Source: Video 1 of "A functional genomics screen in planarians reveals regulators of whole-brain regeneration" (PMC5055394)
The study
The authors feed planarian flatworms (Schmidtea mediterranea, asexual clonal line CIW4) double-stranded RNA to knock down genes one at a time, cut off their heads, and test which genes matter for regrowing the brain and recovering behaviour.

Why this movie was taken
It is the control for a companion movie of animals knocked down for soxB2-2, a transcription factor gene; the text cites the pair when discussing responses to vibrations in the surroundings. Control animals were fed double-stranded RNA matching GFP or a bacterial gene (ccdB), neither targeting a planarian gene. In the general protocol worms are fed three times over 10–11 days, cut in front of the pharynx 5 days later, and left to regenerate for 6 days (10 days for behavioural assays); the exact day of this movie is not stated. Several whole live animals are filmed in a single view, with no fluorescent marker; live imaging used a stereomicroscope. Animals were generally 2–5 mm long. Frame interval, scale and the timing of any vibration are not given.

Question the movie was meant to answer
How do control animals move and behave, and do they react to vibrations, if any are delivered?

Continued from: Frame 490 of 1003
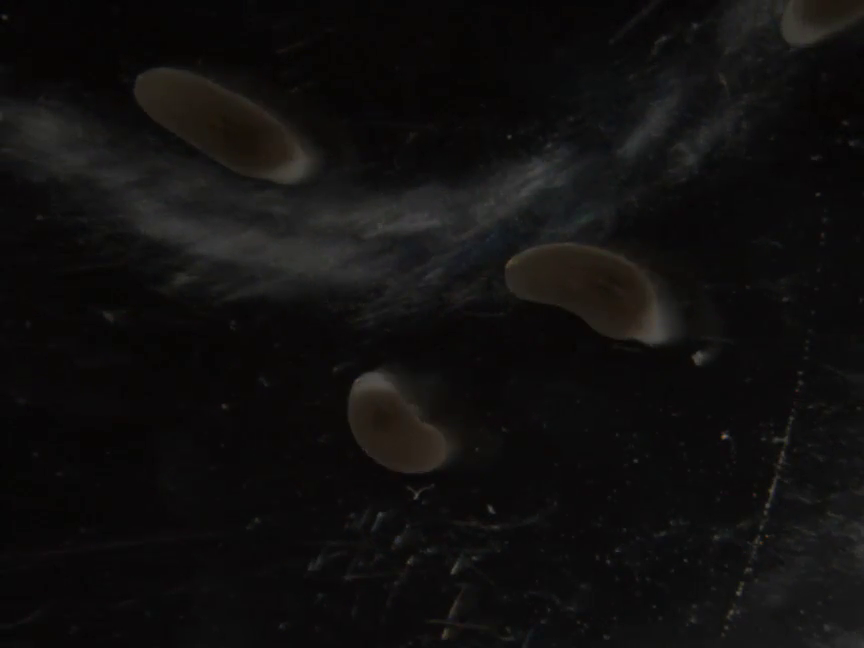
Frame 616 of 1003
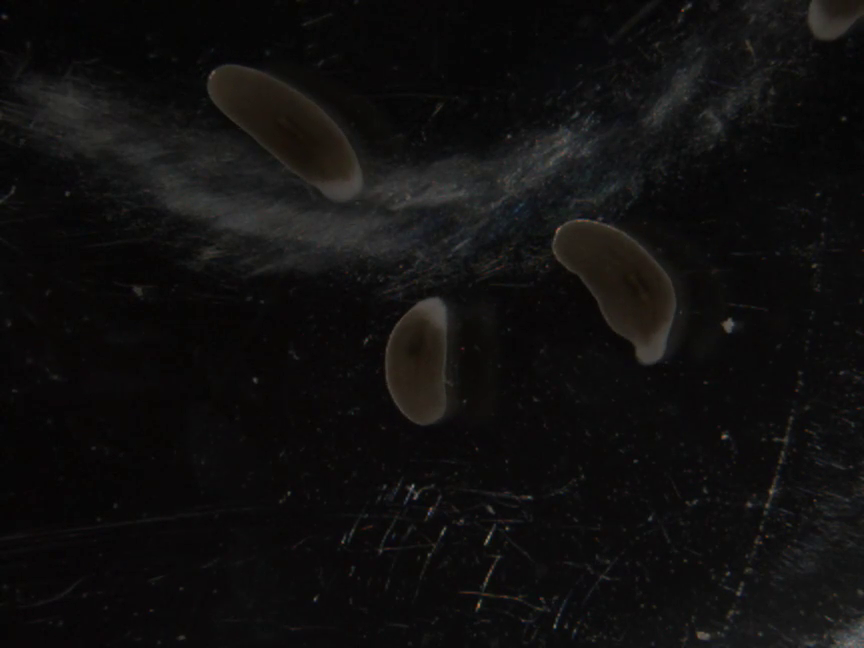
The worms contract further together and then begin to re-extend, on a dish that stays still after one last jolt. Over the first half of the interval the three complete animals each shorten by roughly a tenth, in sharp images, and reach their shortest at about the same time (near frames 540–550). The central worm is then about a quarter shorter than before the dish was first slid. All three lengthen again afterward, by about 5 to 10 percent. Longitudinal muscle probably tightens and then relaxes gradually. Because unrelated exploration would not be expected to line up in three animals, a slow shared reaction to the jolt is the better explanation, though the jolt's strength is unknown.

Gliding and steering continue throughout. The central worm keeps advancing and its front curves gently aside. The neighbour's narrowed, pale head swings steadily toward the hollow flank while its tail barely advances. The third worm pivots as its head moves forward and its tail swings the opposite way; its notch flattens into a nearly straight flank and the blunt head tapers, so its local contraction is easing too.

The fourth worm creeps farther into view with a pale end leading, probably its head. The shortened animals therefore never lose coordinated movement.

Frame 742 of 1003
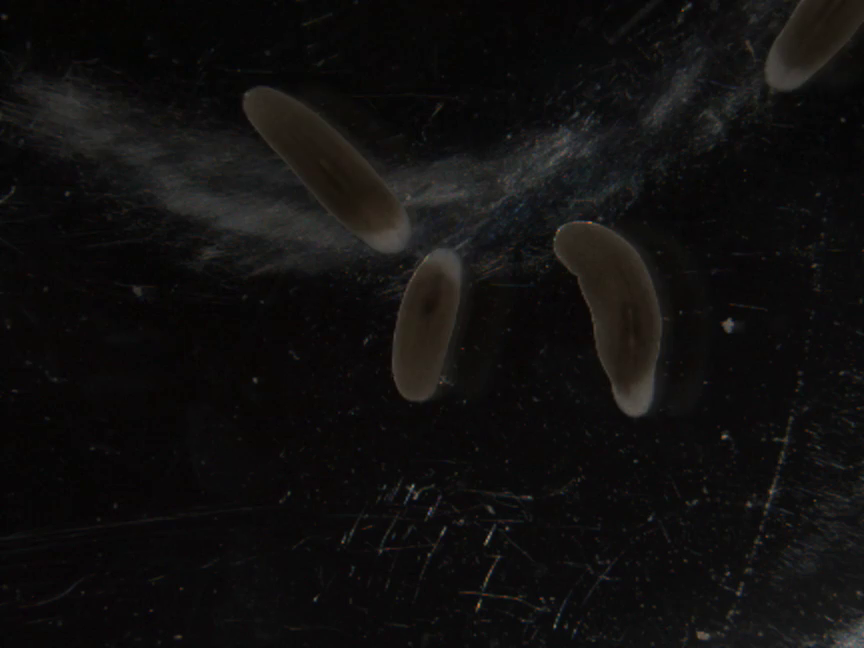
The worms are re-extending together now that the dish is still, which confirms that their stout posture was a real muscular contraction. The central worm lengthens by about 16 percent, the third worm by about 20 percent and the neighbour by more than 20 percent, and the third worm's bent trunk straightens. Longitudinal muscle is probably relaxing while circular muscle squeezes a body of nearly constant volume, so it elongates. The change is gradual, without a jerk, and continues the recovery that had already started.

In the central and third worms the tail also advances, so ciliary gliding adds to the extension. The neighbour differs: its tail barely moves while its head pushes out and swings toward the hollow flank, so most of its advance is stretching and steering. Its pharynx mark lengthens with the trunk. The fourth worm glides steadily in, pale end first, strengthening the reading of that end as its head.

Shared lengthening after the dish stops, following shared shortening while it moved, fits slow recovery from a mechanical stimulus. Whether that stimulus was vibration, sliding or water movement cannot be separated here.

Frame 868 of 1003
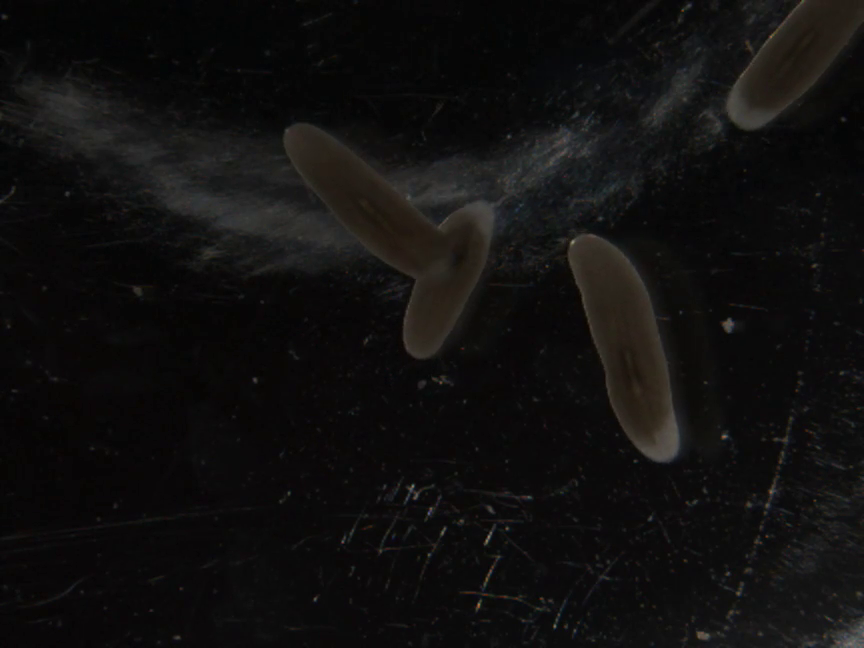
The central worm glides head-first into the third worm's flank and neither animal recoils. On contact, the central worm's pale head flattens against the other's body and then climbs onto it: the pale cap stays visible inside the overlap, and it partly covers the third worm's dark pharynx mark. The head is therefore most likely on top. Because the central worm's tail and pharynx mark keep advancing, ciliary thrust apparently continues, although its full length can no longer be judged.

The third worm also keeps gliding, lengthens by roughly a tenth and curves its front away from the contacted side. This could be touch-guided steering through the nerve cords and longitudinal muscle, but it was already leaning that way, and pushing could contribute.

The neighbour's hooked rear opens and its body straightens and lengthens by a further 14 percent, its head gaining much more ground than its tail. Its muscular bend is therefore easing later than the third worm's. The fourth worm glides steadily in. With the dish still, this continuing extension fits recovery or a return to ordinary cruising.

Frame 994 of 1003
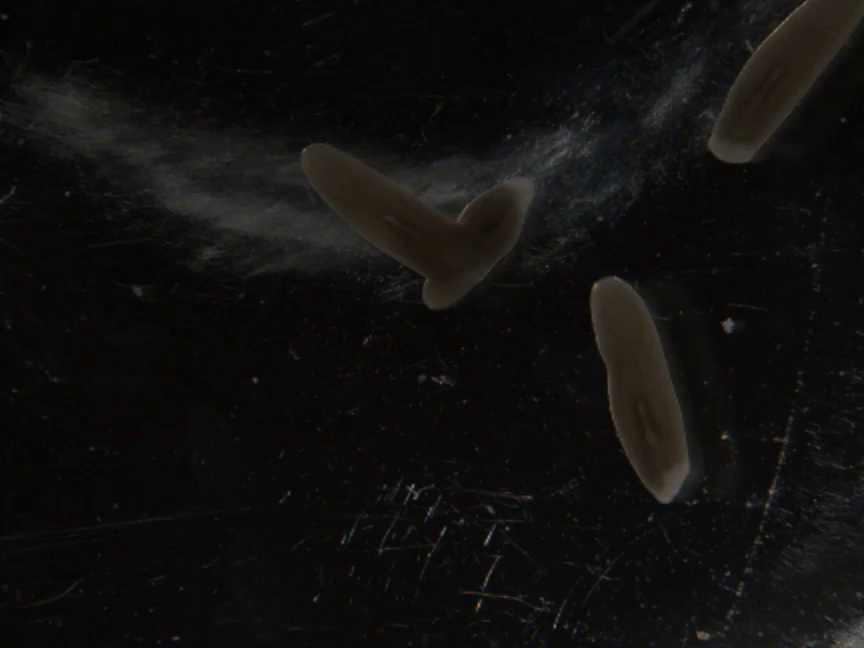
The paired worms slide past each other without recoil, so contact alone has triggered no avoidance. The third worm keeps gliding until the central worm's head, lying on top, rests across its tail half. The third worm straightens and ends slightly shorter, while the central worm's tail and pharynx mark still advance. The central worm's unpigmented head shows as a pale patch within the overlap that stays in line with its own trunk as the other body moves out from underneath. Mucus and ciliary thrust probably let the bodies slip.

The neighbour and fourth worm first glide steadily, then their heads nearly stop late in the interval. The neighbour's tail keeps coming, so it shortens by a few percent as its round head becomes angular; the fourth worm's head turns blunt and squared. Longitudinal muscle is probably drawing the front back, or the head margin is lifting to probe. The dish stays still, so no visible displacement explains the change, though a small vibration could go unseen.

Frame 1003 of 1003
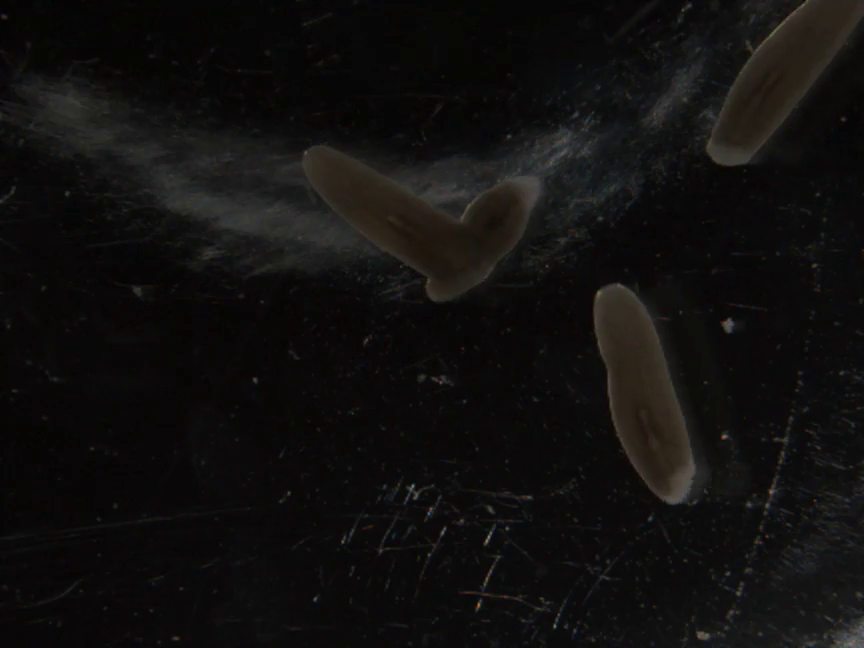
The neighbour worm keeps drawing its rear toward its head: the tail advances steadily while the pale head gains almost no ground, shifting slightly sideways and becoming blunter. The body shortens by about 2 percent more, so longitudinal muscle is probably tightening gradually while the ciliary thrust continues. The head may also be lifting or pressing to probe.

This is not shared. The third worm glides on with head and tail advancing about equally, carrying its tail farther beneath the central worm's front, and the central worm's tail creeps forward too. The fourth worm's squared head also edges ahead, so its near-stop was only a slowing. The dish is still, so no visible jolt explains the neighbour's shortening.

The movie ends with these control animals gliding, steering and adjusting length independently. That contrasts with the earlier shortening and re-extension, which three animals shared around the dish movements and which remain the best sign of a mechanically evoked response.

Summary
Regenerating planarians combine ciliary gliding, probably, with body-wall muscle that sets length and bend. Each worm's unpigmented cap leads, so it is most likely the new head. Up to about frame 229 two worms glide head-first, lengthening and unbending. The dish shifts slightly at about 225–241, then is slid mainly one way from about 293 to 437, drifts back, and jolts once more at 491. The worms ride along without visibly detaching and contract slowly together. The central worm shortens slightly before the main slide, is about 15% below its peak length by 343 and about 27% below near 540. The neighbour falls by a similar amount from its length near frame 190, and the third worm is also shortest then. Heads still extend and steer, and gliding continues, so behaviour never fully arrests. From about 550 all three re-extend, by 16–23% between frames 616 and 742, probably as longitudinal muscle relaxes and circular muscle squeezes; the neighbour keeps straightening to 868. The central worm then meets the third worm's flank and climbs over it without recoil through frame 1003. Real times are unknown because no frame interval is given, and each image is held for about eight frames.

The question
The movie answers most of it. It shows how control animals move: they glide head-first, steer independently and adjust their length. It also shows a shared response around dish movement: three worms shorten slowly while the dish is moved and for a while after the last jolt, then lengthen once it has been still. This matches the known shortening of planarians after a tap or water current (PMC11448475, PMC12626421). Blur hides the exact onset, but sharp views before and after the slide bracket it (291 and 343). The central worm had begun shortening slightly by 289, after the first small shift. It is unknown whether moving the dish was the intended stimulus or just repositioning, and vibration cannot be separated from water flow. This movie alone does not show the gene's role. In the companion soxB2-2 movie, however, the one worm in full view keeps its length within about 1–2% after a comparable slide, which suggests a weaker response; one animal and an uncalibrated stimulus cannot prove it.

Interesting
Worms in the same dish bent unequally. All three shortened, but the third worm curled to one side while the central worm stayed nearly straight. Sensitivity, prior posture or regeneration stage may differ. I am moderately sure of the difference, but not of its cause. Repeated calibrated vibrations to individually tracked worms, with brain markers afterward, would test this.

Forward movement continued while the worms were contracting (343–393), so ciliary thrust and muscle tone may be controlled separately. I am fairly sure of the movement, but cilia were not resolved. High-speed imaging of ciliary beat during vibration, or knockdown of a ciliary motor gene, would test it: contraction should persist without gliding.

Contact between bodies caused no recoil (868–1003), although the third worm curved away slightly. Slow touch by another worm may be ignored, or the touch response may be weak at this stage. Confidence is low from one encounter. Many encounters could be scored, comparing worm contact with a probe, in intact and regenerating animals.

